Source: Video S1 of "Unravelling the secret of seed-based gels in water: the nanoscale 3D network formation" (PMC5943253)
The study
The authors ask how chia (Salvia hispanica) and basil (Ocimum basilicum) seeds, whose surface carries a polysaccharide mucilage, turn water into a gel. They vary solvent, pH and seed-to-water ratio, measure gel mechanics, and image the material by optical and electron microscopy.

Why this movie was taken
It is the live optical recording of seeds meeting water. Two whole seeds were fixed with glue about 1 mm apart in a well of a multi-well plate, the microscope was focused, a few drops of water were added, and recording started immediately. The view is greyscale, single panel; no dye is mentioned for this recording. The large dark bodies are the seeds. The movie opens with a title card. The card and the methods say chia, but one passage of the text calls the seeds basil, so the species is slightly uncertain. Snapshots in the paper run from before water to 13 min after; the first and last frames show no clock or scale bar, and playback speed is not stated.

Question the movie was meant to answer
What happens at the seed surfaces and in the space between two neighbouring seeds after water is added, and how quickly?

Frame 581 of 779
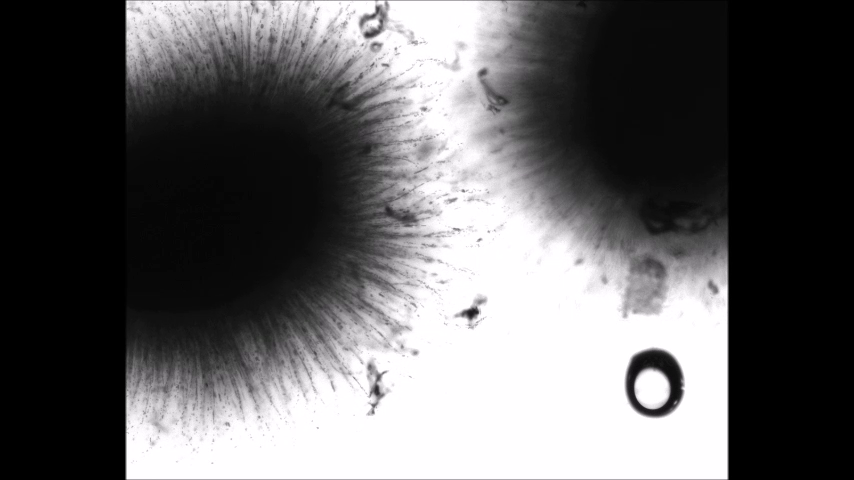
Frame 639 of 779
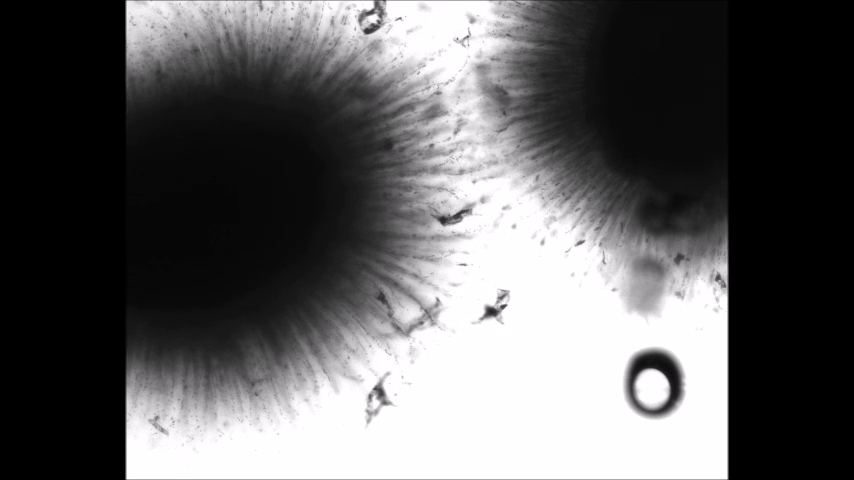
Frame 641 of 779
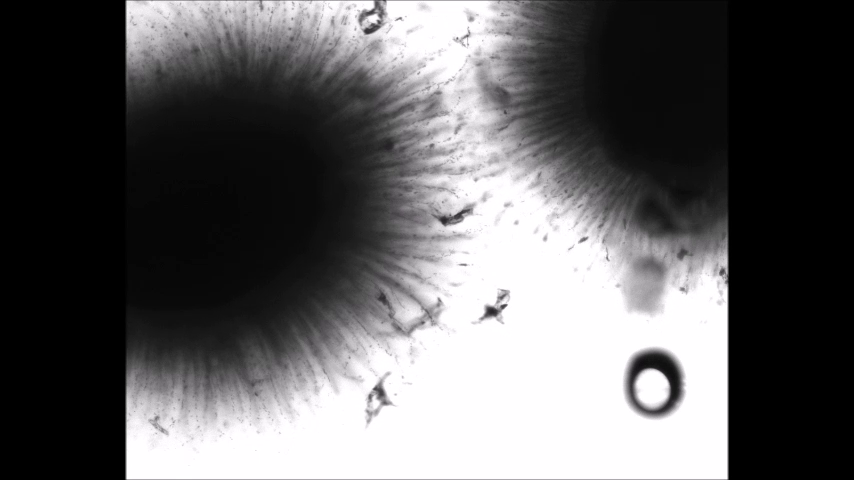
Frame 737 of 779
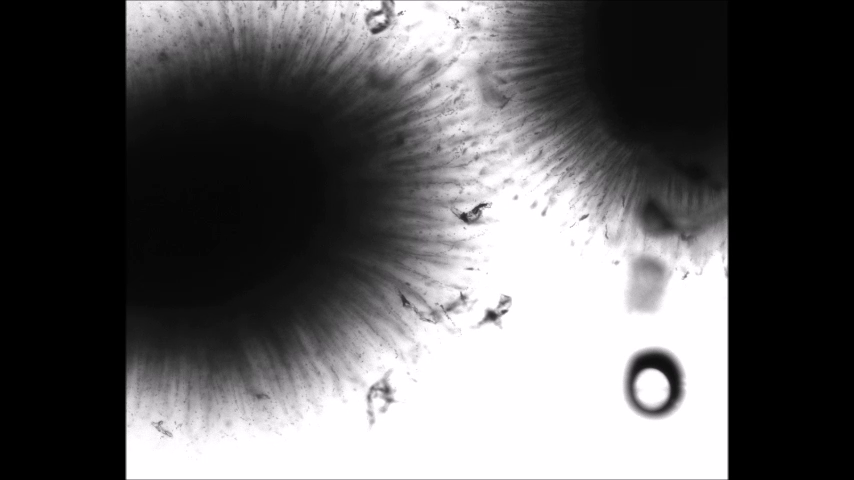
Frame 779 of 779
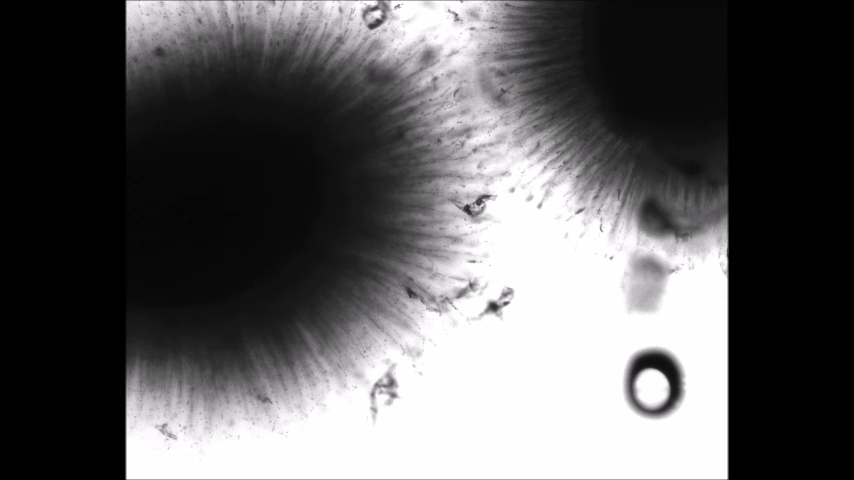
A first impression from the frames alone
A carried debris clump stops in clear water above the floor, possibly held where two invisible gels meet. Seen: a dark star-shaped clump starts on the first nutlet's wall (about 434), rides ahead of its fringe into the lower gap, then almost stops after about 606, while a fragment closer to the same nutlet keeps creeping outward. After the refocus near 628 the clump is sharp while the bubble and comma-shaped debris, probably on the well floor, are blurred. Inference: the clump probably sits above the floor, so sticking to the floor is a poor explanation for its arrest. Transparent gel, perhaps from both nutlets pressing against each other, may hold it. If so, the apparently open lower gap may already be filled with gel, and the coats would have met before and outside the visible overlap. This goes beyond the earlier notes, which treat the lower gap as open.

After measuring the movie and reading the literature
Stalled debris may mark a seed gel's edge
In one movie of two wetted seeds, a debris clump that seems to halt in clear water is above the floor and stops when the edge of its own seed's gel stops swelling, so the neighbour need not be what stops it, though what holds it was not tested.

A chia or basil nutlet extrudes radial mucilage columns when wetted. Here, in one movie of one pair, a debris clump starts on one nutlet's wall, is carried into the gap and stops apparently in open water. Is it held by two invisible gels pressing together? The deciding tests (tracer beads, a z-stack, a lone nutlet) cannot be run on this recording.

The near-stop is real. The clump moves outward at 0.87 px per frame in frames 561-601 and 0.016 in 681-735. Playback seems even, so this falls near 7 minutes after water. Its best focus lies above a speck that was on the dry floor, and it later drifts 5 px down and 8 px up while a bubble stays fixed. It is probably not stuck to the floor.

The neighbour does not seem to be needed. Four of four tracked clumps on this nutlet level off, including the one clump that clearly faces away from the neighbour. The coat edge between that clump and the first one stops with them: 95% of travel at frames 587 (edge), 589 and 601. The sector facing the neighbour most directly advances longest, the reverse of what blocking predicts. The neighbour's visible edge, never nearer than 93 px to its main mass, withdraws to 117 px without freeing the clump. Between frames 651 and 731 the clump drifts opposite to the neighbour's fringe in 8 of 8 windows.

The likeliest holder is its own nutlet's coat, but this is inferred. For it: the surrounding water looks empty partly because the image is saturated, and beaded threads run toward the clump; late on, the clump moves sideways with that coat's fringe in 4 of 4 windows. Against it: in the preceding windows it agrees with that fringe in only 1 of 8; the neighbour's fringe shares the late movement too, 4 of 4; and most faint beads moved less than the clump. Resting loosely in still water remains a real rival.

The paper says only that fibres approach until almost touching or overlapping, and shows the clump unmarked. Its dyed picture of another preparation shows material between two seeds. Transparent envelopes and basil tubules with starch grains and disc caps are known, as is a pectin front in Plantago. What is left is small: in one pair, carried debris stopped with the coat edge while inner debris still advanced.

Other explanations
1. Free in the water or in loose gel: pushed out, then at rest when flow ceased. FOR: 1-of-8 agreement with the fringe in 651-731; everything soft shares the late movement, as slow flow would give. AGAINST: no sign of settling to the floor plane; stop coincides with the coat edge; threads approach it. About 0.2.

2. Held where two gels press together (first reader). FOR: A stops when nutlet 2's visible edge is nearest (93-95 px, 581-621); A and nutlet 2's fringe both move up in 4 of 4 late windows; a clear outer zone of nutlet 2 could not be seen. AGAINST: B stops without a facing neighbour; the sector and the clump facing nutlet 2 most directly keep advancing longest (sector 95% at frame 717); nutlet 2's edge withdraws to 117 px by 701 without freeing A, and A moves opposite to nutlet 2's fringe in 8 of 8 windows from 651 to 731. About 0.12.

3. Stuck to the floor. AGAINST: focus above the floor dot; A later moves 5 px down and 8 px up with the bubble still. About 0.04.

4. Tracking, focus or playback artefact. AGAINST: stable across template sizes; matching Figure 4b panels by eye to frames about 458, 488, 545, 779 gives an even 29-30 frames per minute. About 0.04.

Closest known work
PMC6057646 (opened at passages), the nearest: seed mucilage forms a gel-like transparent capsule; basil tubules hold spiral cellulose and starch grains and are closed by a disc at the top. Same: transparent envelope, granule-bearing radial threads, material carried at the tips. Differs: stained or dried endpoints, single seeds, no debris tracking.

PMC7366641 (opened at passages): Plantago ovata mucilage expands with a pectin-rich front ahead of a firmer layer; wall platelets are released early. Same: diffuse outer front. Differs: another family, no neighbour. It says release in chia has not been documented in detail.

PMC11650531 (opened at passages): review; transparent envelopes form within minutes and adhere to soil particles. No kinetics of carried debris.

PMC6600900 and PMC7943791: search openings only, two-layer Arabidopsis mucilage.

Left as new: only the timing, in one seed pair, of carried debris stopping with the coat edge while inner debris still advances.

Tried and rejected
Wrong starting coordinates for dot, comma and bubble; dot and bubble re-measured. Maximum-gradient sharpness barely separated planes; replaced by a high-pass ratio. A rigid-rotation reading of the late field was replaced by local-fringe comparison. The late correlations r = 0.98 and 0.92 rest on four windows (my first draft said five) and are no longer used as evidence. The nutlet-2 comparison in a check read a wrong column and is void; a check replaces it. Counter-rotation of the coats as proof of contact was dropped: flow gives the same pattern. Bead tracking is too noisy to prove tethering. Searches on neighbouring-seed contact and Lamiaceae nutlets found nothing closer.

